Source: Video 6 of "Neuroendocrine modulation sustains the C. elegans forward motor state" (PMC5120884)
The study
The authors examine the anatomy, development and function of RID, a single C. elegans neuron whose axon runs along the whole dorsal nerve cord. They use electron microscopy, mutants, calcium imaging, ablation and optogenetics to ask what it does in locomotion.

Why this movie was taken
It is a representative optogenetic trial. One young adult (ZM9315 in the caption; the strain table lists ZM9351) carries the red-light-activated cation channel Chrimson restricted to RID and was kept on retinal plates. It crawls on a thin agar plate without food. A 635 nm laser is switched on during forward movement. Single panel, dark-field infrared imaging, 10x objective; no fluorescence is shown and RID itself is not visible. The circle marks the head (top right at the start); the white outline is presumably drawn by the tracking software. A motorised stage keeps the worm centred, so travel across the plate is not seen directly. Printed labels give seconds (0 to 19) and LASER OFF/ON. No scale bar.

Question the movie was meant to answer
Does the worm's movement change when the laser is on, and if so how?

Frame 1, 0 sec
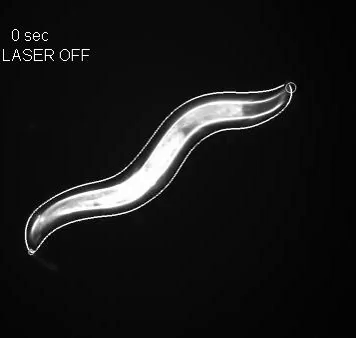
A crawling worm moves by contracting body-wall muscle on one side while relaxing the opposite side, and passing these bends along its length. In C. elegans generally, cholinergic motor neurons excite the muscle (B-type for forward, A-type for backward), while GABAergic D-type neurons relax the opposing side. Interneurons such as AVB and AVA bias the choice of direction, and stretch feedback helps carry each bend from head to tail during forward crawling.

RID sits outside this core loop: its cell body lies in the head and its single axon runs the length of the dorsal cord, so it could influence motor output along the whole body. Chrimson, loaded with retinal from the plate, should let red light depolarise RID alone, testing whether its activity is enough to change ongoing locomotion.

Here, with the laser off, the worm holds a smooth, shallow S, with alternating bends from the head to the curved tail. Dorsal and ventral muscles are therefore contracting in a coordinated pattern, without coiling or a deep turn. The strongly scattering intestine, probably with gonad, fills the trunk behind the clearer pharyngeal region, consistent with an intact adult. This posture fits forward crawling, but one frame cannot show which way the wave travels.

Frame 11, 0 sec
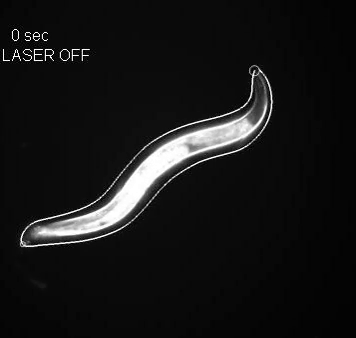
The worm is crawling forward, which the first frame could not establish. The existing bends travel toward the tail relative to internal landmarks: the anterior bend starts near the front edge of the dense mid-body contents and ends behind it, the next bend shifts rearward along the trunk, and the tail uncurls as the last bend runs off its end. Relative to fixed specks on the agar, the trunk moves headward, so the backward-travelling wave is producing thrust.

Meanwhile, the head swings progressively to one side and a new bend deepens behind it within the first second. Muscle on the inside of that bend is probably being excited by head motor neurons such as SMD and RMD. Farther back, B-type neurons probably carry each bend onward, aided by stretch from the segment ahead, while D-type neurons relax the opposite muscle.

All this occurs with the laser off, so it is the baseline: forward drive is running without imposed RID activation.

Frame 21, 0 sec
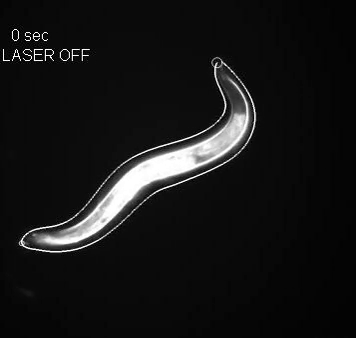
The worm continues forward crawling, and the bend started at its head is now being handed to the trunk. The curve that was centred on the neck broadens rearward to include the front of the intestine. The opposite mid-body bend, whose peak already lay behind the dark notch in the gut contents, now clears that notch with its front edge too, and the last bend moves into the tail, curling it. Every bend travels the same way, while the trunk advances headward relative to a speck on the agar, so thrust continues.

As the wave passes, muscle just behind each bend must shorten while muscle at its front edge lets go. B-type neurons, sensing stretch from the segment ahead, probably time this handover. The head keeps swinging toward the same side, but its foremost part is straighter than the neck. Head motor neurons may be about to switch sides, although no opposite bend is established yet.

The laser is still off, so this smooth, steady propagation reflects the worm's own forward drive.

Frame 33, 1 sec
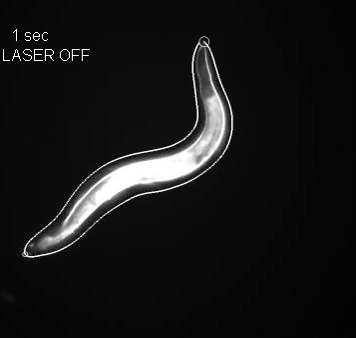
The worm's head is now starting the next half-cycle, while its trunk carries the previous bend toward the tail. The neck, strongly curved before, unbends, and late in the interval the foremost head swings back, giving the nose a slight opposite curve. This supports the earlier suspicion that the head motor circuit was about to switch sides: muscle that held the neck bend is probably relaxing as its counterpart is recruited. Whether that side is dorsal or ventral cannot be told here.

The bend that left the neck now peaks in the front half of the intestine, reaching toward the dark notch. The opposite mid-body bend moves farther behind that notch, and the tail straightens as its bend runs off the end. B-type neurons are probably still passing excitation back segment by segment. The trunk keeps advancing headward past the agar speck, so the waves still produce thrust.

With the laser off, this head reversal is part of ordinary forward undulation, not a change of travel direction.

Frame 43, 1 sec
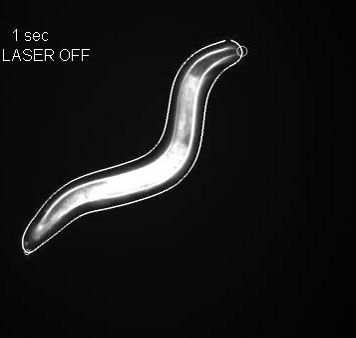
The worm's head circuit has completed its switch of sides, so a new bend now joins the train of waves driving it forward. The slight opposite curve at the nose deepens and spreads back through the pharyngeal region as the head swings steadily across, while the front of the intestine straightens. Muscle on the new inner side is probably being excited by SMD and RMD motor neurons, with inhibition and stretch feedback helping to end the previous bend.

The previous head bend now peaks behind the dark notch in the gut, which it had not passed before. The opposite bend ahead of it in the train has moved into the posterior body, and the last tail bend has run off the end. B-type neurons probably recruit each segment in turn, so neighbouring regions stay in alternating phases.

An agar speck slips rearward past the tail, supporting continued forward travel. With the laser off, this is still baseline rhythm.

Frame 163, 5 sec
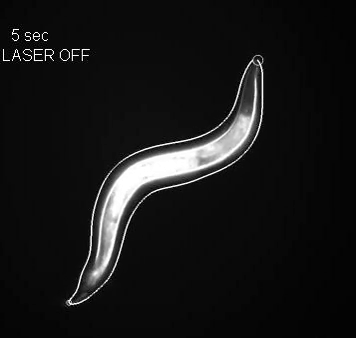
The worm keeps crawling forward and goes through nearly two full undulations since the last note. Its head bends one way, across, back and across again, at about 2.0-2.4 seconds per cycle, which sets the baseline pace before any stimulation. Late in the interval the nose first points toward one side, then sweeps across, and the curve it sets up spreads from the pharyngeal region into the front of the intestine. Ahead of this in the train, the opposite bend moves from the anterior intestine past the dark gut notch and into the posterior trunk, while the bend before that runs into the tail. SMD and RMD probably drive the head switch, and B-type neurons the rearward recruitment.

A small mid-body bump, stretched on the outer edge of one trunk bend and later on the inner edge of the next, stays on the same side of the body and is probably the vulva. If so, the current trunk bend is ventral and the new head bend dorsal, tentatively answering what an earlier note left open.

The trunk bend here is therefore one undulation later than the head bend of the previous note. With the laser still off, head-to-tail propagation persists as baseline.

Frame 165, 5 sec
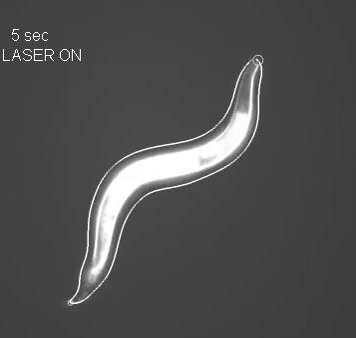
The laser has just come on, so Chrimson should now be depolarising RID, but the worm has not visibly changed its behaviour. The bend at the front of its intestine and the opposite bend in its posterior trunk both shift only slightly tailward, keeping their S-shaped relationship. The pharyngeal region straightens, and the nose tips faintly away from the neck bend, probably as the head circuit approaches its next switch. Forward crawling is therefore continuing, without a pause, coil or reversal.

The sudden brightening is laser light reaching the camera, not a response of the worm's tissue.

Channelrhodopsins open within milliseconds, whereas bends take a second or more to travel, so a change in motor output could not yet show clearly. Other work finds that RID is rich in dense-core vesicles and releases neuropeptides such as FLP-14, which would probably act more slowly than a fast synapse. This moment thus marks the start of the test, with the ongoing forward wave as its reference.

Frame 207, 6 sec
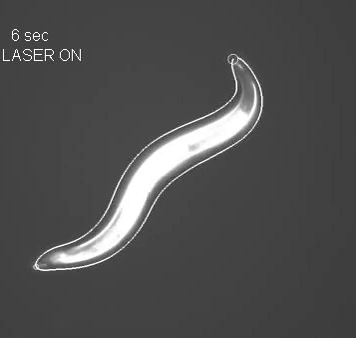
The worm keeps crawling forward with the laser on: RID activation has not stopped, reversed or disorganised the rhythm. Within about 1.4 seconds, the head completes most of a cycle, swinging across to launch one bend and then back to launch its opposite. The earlier neck bend passes the dark gut notch into the posterior trunk, while the bend ahead of it runs off the tail. An agar speck falls steadily behind the tail, at about 0.14 body lengths per second against 0.11 in the opening second of the trial, so thrust is sustained and probably somewhat stronger.

The mid-body bump stays on one body edge whether that edge is stretched or shortened, favouring the vulva over a compression fold. The head therefore probably swings ventrally, then dorsally, so the motor circuit still alternates sides and RID's dorsal axon is not locking the worm into a dorsal bend.

This fits RID peptides modulating or sustaining forward drive, while B-type neurons probably still time the bends. The ventral head swing lasts about 0.8 seconds, against 1.0-1.2 seconds for the two before the laser, so the cycle has begun to quicken. One half-cycle cannot separate this from baseline variation or a response to light and heat.

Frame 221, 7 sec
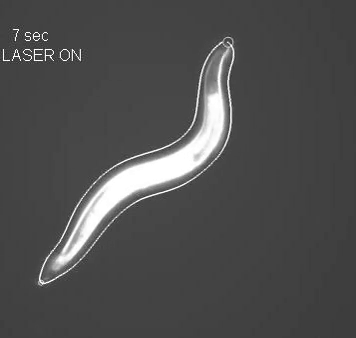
The worm carries on forward crawling with RID's channel still being driven, and its head circuit now switches sides again. The neck bend, probably dorsal by the vulva landmark, leaves the pharyngeal region and passes back through the front intestine to just ahead of the dark notch. The nose then tips the opposite way, starting a new, probably ventral, bend. The ventral bend ahead of it moves farther into the posterior trunk, while the last dorsal bend runs off the tail, which uncurls.

All three regions shift within about half a second, so timing remains coordinated along the body. The dorsal muscle of the neck must be letting go as ventral muscle is recruited, even with RID stimulated. RID therefore seems not to impose tonic dorsal contraction; any effect is probably modulation of a rhythm generated by head and B-type motor neurons.

Tailward waves indicate continued forward drive, but with no clear fixed agar landmark here, a gain in speed cannot be judged.

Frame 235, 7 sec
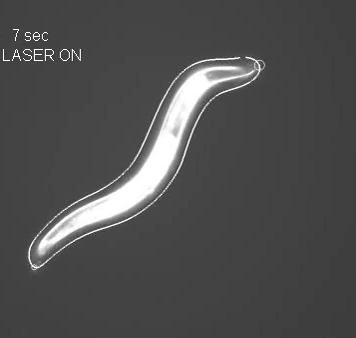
The worm turns the slight ventral tip of its nose into a full neck bend, so forward undulation runs on through another half-cycle under RID stimulation. The head sweeps ventrally without pausing, and the new bend spreads back until it centres near the pharynx-intestine border. Meanwhile the dorsal bend, which had reached the dark notch, moves behind it into the mid-body, and the older ventral bend reaches the tail and curls it.

The small mid-body bump reappears on the stretched outer edge of the dorsal bend, which strengthens its reading as the vulva and so the dorsal-ventral assignment.

Ventral neck muscle is probably driven by SMD and RMD, while B-type neurons, cued by stretch, recruit dorsal muscle farther back. Opposite sides are thus active at different levels at once, although RID's axon runs along the whole dorsal cord. Any peptide it releases is therefore more likely to adjust the gain or pace of this wave than to set its phase. The first full head cycle since the laser came on has taken about 1.7 seconds, shorter than the 2.0-2.4 seconds of the cycles before it, so the rhythm has quickened, though a single cycle is thin evidence for RID as the cause.

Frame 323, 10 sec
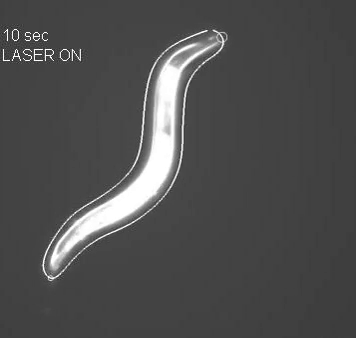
The worm sustains forward crawling about five seconds into RID stimulation, long enough for slower peptide release to have begun acting. Its head completes nearly a full cycle, from a ventral neck bend through a deep dorsal one and back to ventral. Head cycles now take about 1.5-1.6 seconds, a little less than the 1.7 seconds of the first stimulated cycle and well below the 2.0-2.4 seconds before the laser, so the quickening is real in this trial.

The ventral bend travels from the front intestine past the gut notch and vulva to the tail, with the dorsal bend following into the mid-body. The vulval bump lies inside the ventral bend and later outside the dorsal one, supporting the side assignment. An agar speck drops behind the tail, so the waves still yield thrust; over this short stretch the worm covers roughly 0.15 body lengths per second.

The S-shape resembles that at 7 seconds, but the whole body axis has swung about 12 degrees toward the probable dorsal side, a mild turn that ordinary steering could explain. RID output is probably supporting forward drive while head and B-type motor neurons keep time.

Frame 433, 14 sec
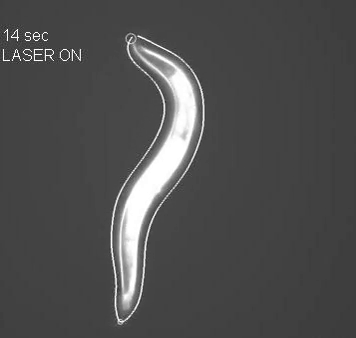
The worm is still in forward crawling about nine seconds into RID stimulation, and its rhythm is now at its quickest. The head completes a dorsal-ventral-dorsal cycle in about 1.4 seconds, slightly faster than at 10 seconds and roughly two-thirds of the baseline cycle. The quickening has thus persisted over many cycles, although light, heat or a spontaneous change of pace remain possible causes.

The anterior dorsal bend passes the gut notch and moves into the tail, followed by a ventral bend that passes the vulval bump into the posterior trunk. Sustained tailward propagation fits peptide release from RID supporting forward drive, while head and B-type motor neurons probably keep the time.

The newest dorsal neck bend is somewhat deeper than the one a cycle earlier, and the body axis has veered about 20 degrees further dorsally since 10 seconds. The dorsal turn is therefore still building up. Ordinary steering could explain it, since ventral bends still form, though they are now shallower at the neck than the dorsal ones.

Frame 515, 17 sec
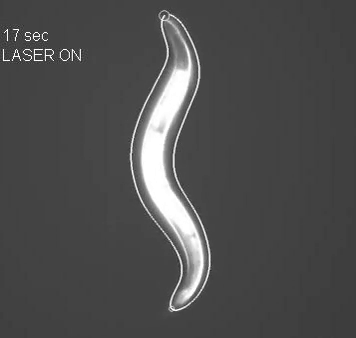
The worm is still crawling forward about 12 seconds into RID stimulation. Over roughly the last second and a half, its head completes nearly a full cycle, at about 1.6 seconds slightly slower than at 14 seconds but still well inside the baseline of 2.0-2.4 seconds. The rhythm has therefore held but not accelerated further, as would be expected if RID peptides sustain forward drive while head and B-type motor neurons set the timing.

The dorsal neck bend was unusually deep, turning the head slightly more than a right angle from the trunk. The head then swept back, formed a clear ventral bend, and is already bending dorsally again. The deep dorsal bend moved past the gut notch and vulva into the tail, becoming shallower, with the ventral bend following into the mid-body. A strong steering swing by SMD and RMD probably explains the depth, though RID-biased dorsal excitability cannot be excluded.

The body axis ends about 14 degrees farther dorsal than at 14 seconds, so the veer has continued to build up. Late in the interval faint agar specks slide tailward, showing that the worm is still making ground.

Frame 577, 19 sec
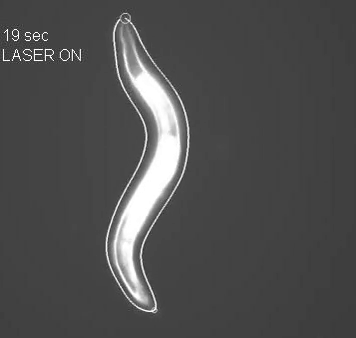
The worm is still crawling forward about 14 seconds into RID stimulation, with no pause or reversal in this interval. Its head swings ventrally, then dorsally, and at the end begins to tip ventrally again. The head is cycling about every 1.5 seconds, so the quicker rhythm has held rather than fading. A faint agar speck slides tailward at about 0.14 body lengths per second, faster than the 0.11 in the opening second before the laser.

The ventral swing turns the head about 75 degrees from the trunk, the widest ventral swing against the trunk since the laser came on but no deeper than one made before it. The bend passes the gut notch and vulva and reaches the posterior body with nearly undiminished curvature, while the dorsal bend behind it has passed the notch. The body axis has stopped turning dorsally. Wide ventral swings are therefore still available, which weakens, without excluding, the dorsal-excitability explanation left open in the previous note. SMD and RMD probably drive these head swings, while B-type neurons relay them.

Overall, this trial fits RID peptides sustaining and quickening forward drive without dictating phase. However, only two baseline cycles are available, and only a no-retinal control could exclude a response to light or heat.

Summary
The worm crawls by passing alternating dorsal and ventral muscle bends from head to tail. Head motor neurons probably start each bend. B-type neurons, cued by stretch, probably relay it, and D-type neurons relax the opposite side. RID, with its dorsal-cord axon, probably modulates this loop through peptides.

From 0 to about 5.4 sec, laser off, the worm crawls forward at its own pace, with neck cycles of roughly 2.0-2.4 seconds. Once the laser should be depolarising RID, forward waves continue without a pause or reversal. The first full cycle takes about 1.7 seconds, and later ones about 1.3-1.6 seconds, quickest near 12-13 sec. The faster rhythm persists to 19 sec without fading. Bends still form on both sides, so the oscillator keeps alternating. RID stimulation therefore appears to raise the pace of the existing forward rhythm, without replacing its pattern.

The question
Yes, the worm's movement changes: it keeps crawling forward but undulates faster, by roughly 50%. The bends show this at every level from neck to tail, with long cycles before the laser and shorter ones from the first cycle afterwards. Agar specks show it also gains ground faster, from about 0.11 body lengths per second in the opening second to about 0.14-0.15 just after onset, near 10 sec and at 17-19 sec. This supports RID activity promoting forward drive, in line with other work in which RID activity tracks velocity (PMC6892467).

The answer is still partial. Only two baseline cycles are available, the second slightly slower, and ground speed can be read only in short stretches. One animal without a no-retinal control cannot exclude a response to light, heat or chance, although known worm photosensation is mainly to short wavelengths (PMC7755287), which makes a direct response to red light less likely.

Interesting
1. *Rapid onset.* The first ventral head swing after onset lasts about 0.8 seconds, against 1.0-1.2 before, and the first complete cycle is already shorter. RID peptides may act quickly, or a faster signal may contribute. Confidence is moderate for the timing and low for the mechanism. Brief pulses in *flp-14* and *unc-31* mutants, with no-retinal controls, would test it. RID's FLP-14 can also restrain arousal by oxygen (PMC13732711), so its effect may depend on context.

2. *Faster rhythm, similar wave.* The wave stays about 0.7-0.8 body lengths long before and during stimulation, while frequency rises by half. Ground speed seems to rise less, by about a third, so slip on the thin agar may grow, or the short samples may mislead. RID might tune the rhythm generator while body mechanics largely hold wavelength. Confidence is moderate; stage coordinates would test it.

3. *Gradual turn.* The cycle-averaged body axis rotates about 45-50 degrees towards the probable dorsal side between 6 and 17 sec, then levels off. Ventral neck bends average about a quarter shallower than dorsal ones during stimulation, whereas the few baseline bends were nearly equal. This could be a mild dorsal bias, but the axis had already turned about 10 degrees the same way before the laser, so ordinary steering could explain it. Confidence is low. Many trials scored by vulval side, with mock illumination, would distinguish these.

